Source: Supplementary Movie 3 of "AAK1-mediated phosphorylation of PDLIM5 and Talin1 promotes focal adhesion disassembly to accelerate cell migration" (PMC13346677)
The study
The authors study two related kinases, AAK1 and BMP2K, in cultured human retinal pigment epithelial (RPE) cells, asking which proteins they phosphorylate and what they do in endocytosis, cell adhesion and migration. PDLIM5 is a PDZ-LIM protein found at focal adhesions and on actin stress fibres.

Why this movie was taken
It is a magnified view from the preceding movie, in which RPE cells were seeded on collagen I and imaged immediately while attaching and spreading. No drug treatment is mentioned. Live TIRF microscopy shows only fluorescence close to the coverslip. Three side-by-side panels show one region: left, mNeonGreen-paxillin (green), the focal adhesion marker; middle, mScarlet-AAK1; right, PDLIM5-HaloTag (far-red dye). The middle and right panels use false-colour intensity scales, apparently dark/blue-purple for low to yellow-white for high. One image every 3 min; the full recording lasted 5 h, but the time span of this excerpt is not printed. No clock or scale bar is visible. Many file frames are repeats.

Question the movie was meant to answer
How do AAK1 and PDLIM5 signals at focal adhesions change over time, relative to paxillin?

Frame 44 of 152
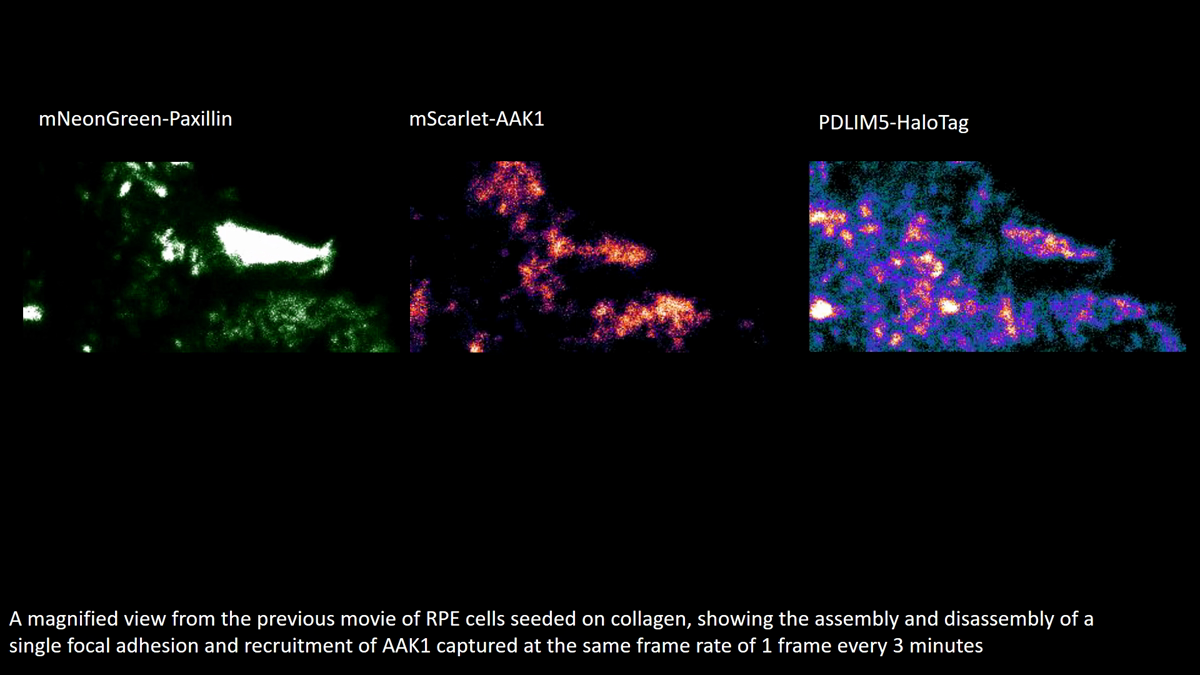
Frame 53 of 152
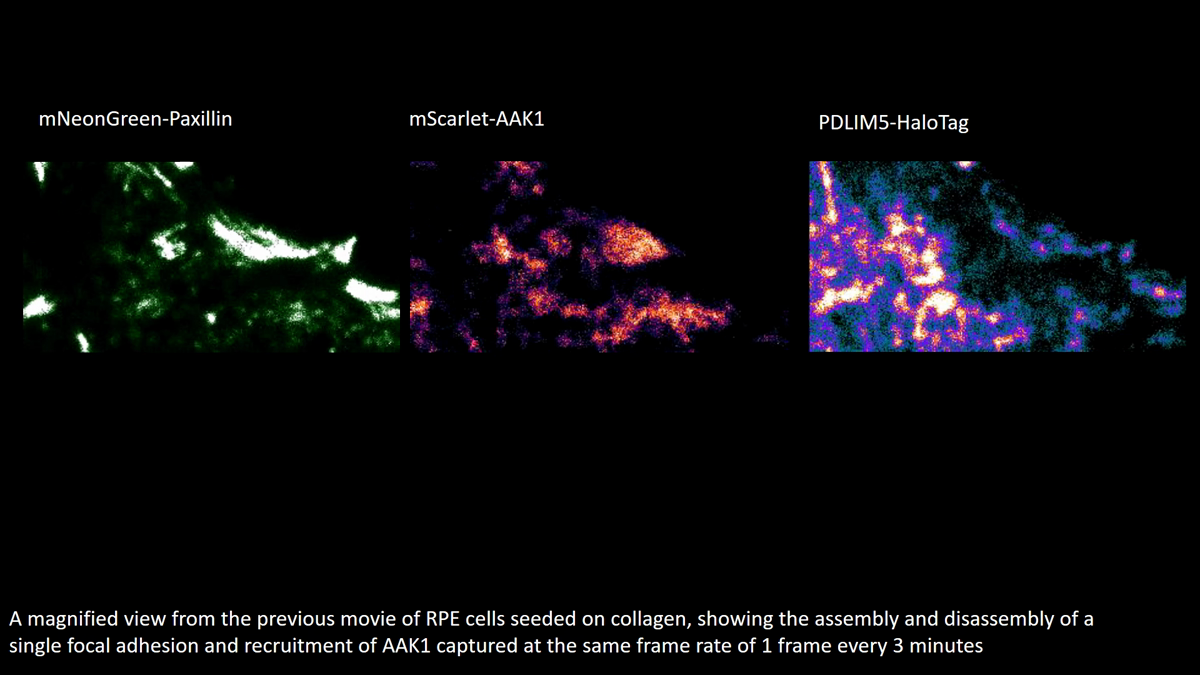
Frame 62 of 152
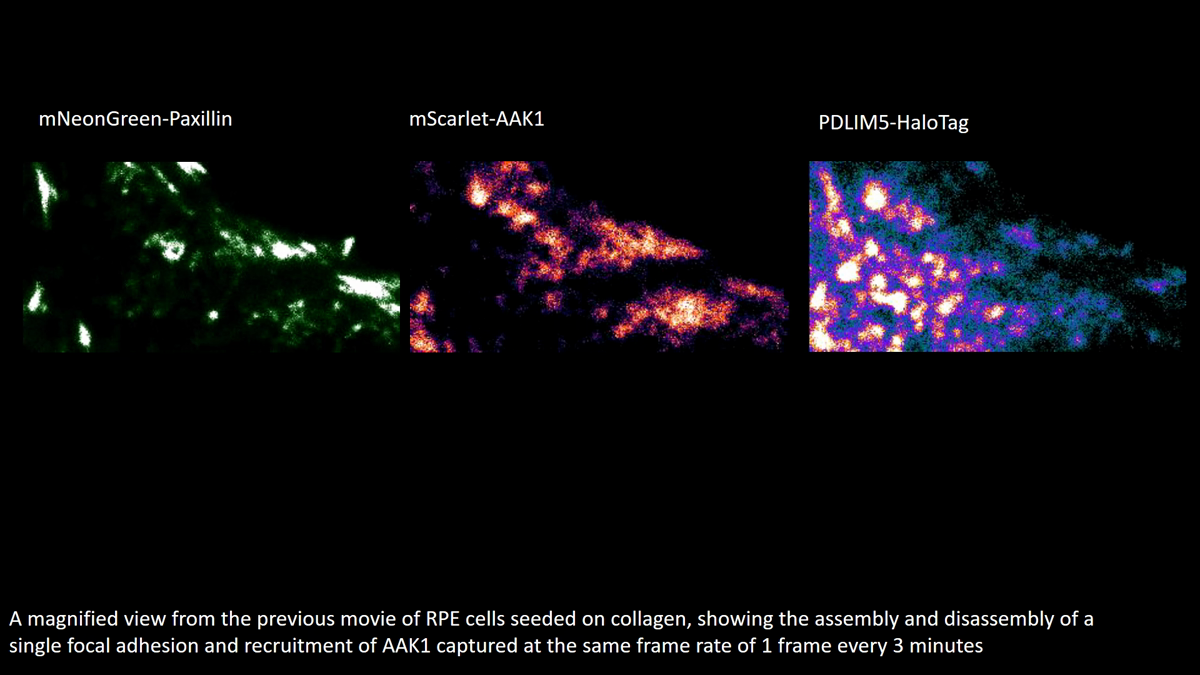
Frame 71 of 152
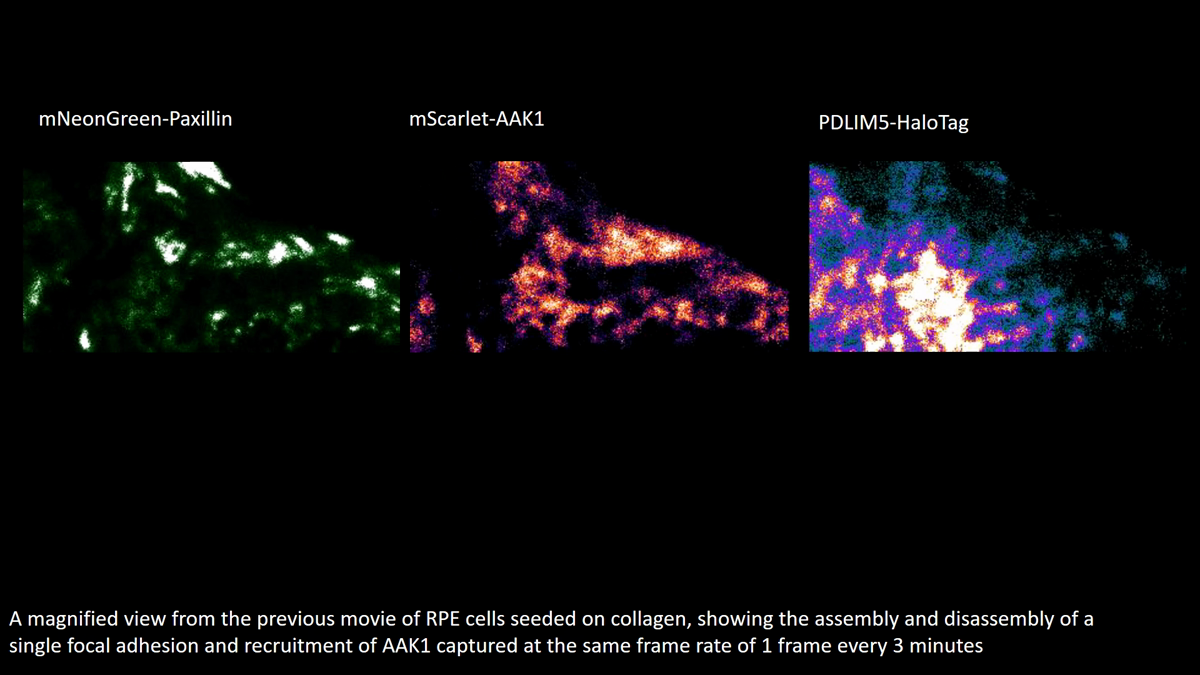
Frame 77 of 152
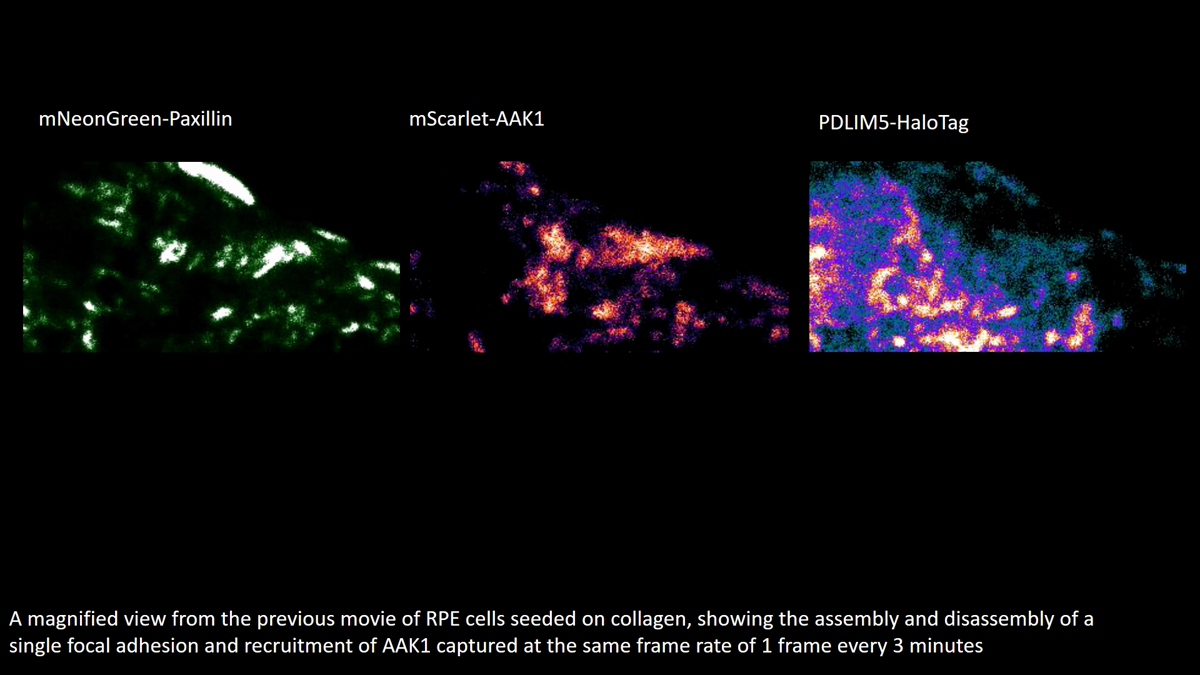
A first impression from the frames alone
AAK1 takes over and keeps the footprint of the dismantled adhesion. Seen: AAK1 first occupies the cell-facing end and middle, then spreads outward until it forms a dense tapered wedge at nearly the position, length and orientation of the earlier paxillin wedge. It stays there through frame 77, after most paxillin has fragmented and PDLIM5 has dropped to near surroundings. Known: clathrin machinery can bind integrins, and focal adhesions in other cells can convert to clathrin plaques (PMC10920918). Inference: a receptor or membrane patch may outlast the paxillin/PDLIM5 layer and hold AAK1, so the site is converted or remembered instead of simply removed. A brief uptake event would be expected to leave sooner. AAK1 arrival during disassembly is the movie's stated subject; the long retention in the adhesion's shape is the unexplained part.

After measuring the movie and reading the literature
AAK1 briefly outlasts paxillin at some dissolving adhesions
In one large dissolving cell adhesion the kinase AAK1 fills the earlier wedge-shaped outline and is still there when filming stops, but in the parent movie only 2 of 61 vanished adhesions kept AAK1 at every time checked.

Two things first. The proposed cause, conversion to an integrin or clathrin patch, cannot be tested here: integrin, clathrin, actin and a membrane marker are all missing. And the test of whether long retention is general came out against it: in the parent recording, Movie 2, only 2 of 61 vanished adhesions stayed AAK1-positive at all five times checked.

Focal adhesions are the patches by which a cell grips collagen. Paxillin marks them, PDLIM5 is an actin-linked layer, and AAK1 is a kinase best known from endocytosis. In the one wedge the reader chose, the observation holds. After removing held frames and the second loop, I froze the paxillin outline at 33 min. By 69 min displayed paxillin inside it had fallen from 243 to 72 and AAK1 had risen from 18 to 130, with 25 around it; PDLIM5 had fallen towards its surroundings. From 57 min the unshifted outline ranks in the top 0.1-0.75% of about 4,000 shifts; at 39-45 min it does not. Late AAK1 overlaps earlier paxillin (IoU up to 0.69) far better than paxillin present at the same time (at most 0.16). AAK1 sweeps outward, and in the 6 of 8 columns where paxillin halves, AAK1 half-rise comes 3-15 min sooner. Outer paxillin is only partly lost and AAK1 dips at 72 min, so this is a fragmenting adhesion, not an absent one. Of two other adhesions in the crop, neither kept AAK1 clearly.

In Movie 2, AAK1 exceeds each adhesion's own shifted control in 32 of 61 at the last paxillin image, 17 two images later and 6 at six images, where about 3 are expected by chance. So AAK1 outlasts paxillin at some adhesions, usually briefly.

The paper already prints this adhesion (Fig. 6b), plots AAK1 at about 0.6 when paxillin is near zero (Fig. 6c), and draws AAK1 left on actin (Fig. 7f). Supplementary Fig. 8 shows membrane probes not enriched at adhesions in static cells. Its profiles stop at paxillin loss. Nearest outside, PMC10920918 shows stonin1 replacing paxillin on a stable integrin scaffold. What is left as new is small: AAK1's match to the old outline and its sweep in one adhesion, and a short tail in 17 of 61. Slow release from a residual actin/integrin scaffold is likeliest, by inference.

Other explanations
1. Conversion to a clathrin/integrin plaque or other non-canonical adhesion (first reader's inference). The needed test, integrin and clathrin with AAK1, cannot be run. For: stonin1 replaces paxillin on stable beta5 integrin (PMC10920918); AAK1 pulldowns include clathrin, AP2 and ITGB5 (Fig. 5a). Against: sustained retention in only 2 of 61; in that paper clathrin was recruited less than stonin1 and was short-lived in networks; AAK1 is 40% dimmer than BMP2K in coated pits. About 12%.
2. AAK1 sits on remaining paxillin, so nothing is outlasted. For: outer paxillin only partly lost; AAK1 higher in paxillin-rich parts at 57-69 min. Against: no such excess at 75 min; Movie 2 tail where paxillin is gone. About 13% as the whole account.
3. Membrane closeness or TIRF illumination. The needed test, a membrane marker in this wedge, cannot be run. Against: PDLIM5 falls in the same outline while AAK1 rises; WGA and PH probes do not enrich at adhesions in Supplementary Fig. 8C-D, viewed, other cells, static. About 8%.
4. Display scaling, repeats or a general AAK1 rise. Duplicates removed; rise in the outline about 7-fold versus under 2-fold elsewhere. Clipping affects how much. About 7%.
5. Sliding adhesions or longer AAK1 streaks mimic the Movie 2 tail. Demanding no paxillin within 3-5 px from the second image kept it; not fully excluded.

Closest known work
PMC10920918 (opened in part), nearest outside paper: in C2C12 cells stonin1 progressively replaces paxillin on a stable beta5-integrin scaffold, followed about 110 min in 36 adhesions. Same: an endocytosis-linked protein takes an adhesion's place as paxillin leaves. Differs: stonin1, integrin imaged directly, other cells.
PMC13346677 (source, opened): same adhesion, late AAK1 peak, AAK1 high at the end of paxillin lifetime. Differs: no spatial footprint and no post-loss measurement.
PMC4600748 (opened in part): stonin1 accumulates as paxillin fades in MEFs. Same timing; other protein.
PMC10225744, PMC9234671, PMC4846324 (search abstracts only, not opened): clathrin lattices or adaptors at integrins; no AAK1 in the text seen.
Left as new: for AAK1, the match to the earlier outline and outward sweep in 1 adhesion, and a short tail after paxillin loss in 17 of 61.

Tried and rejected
Came out against: a general 'kept footprint' (2 of 61 sustained; large adhesions no better).
Could not be run: integrin, clathrin, actin or membrane marker in this wedge; FRAP; following it past 75 min.
Failed: inferno colour inversion (error about 35), so summed RGB was used; locating the crop in Movie 2 (a check printed nothing; a check best correlation 0.43 in the mirrored panel); a first per-adhesion count printed nothing and was rerun in local windows.
Movie 2 has about 35 distinct images, fewer than about 100 expected for 5 h at 3 min, so decay is in images, not minutes. A looser first count of 25 adhesions was replaced.

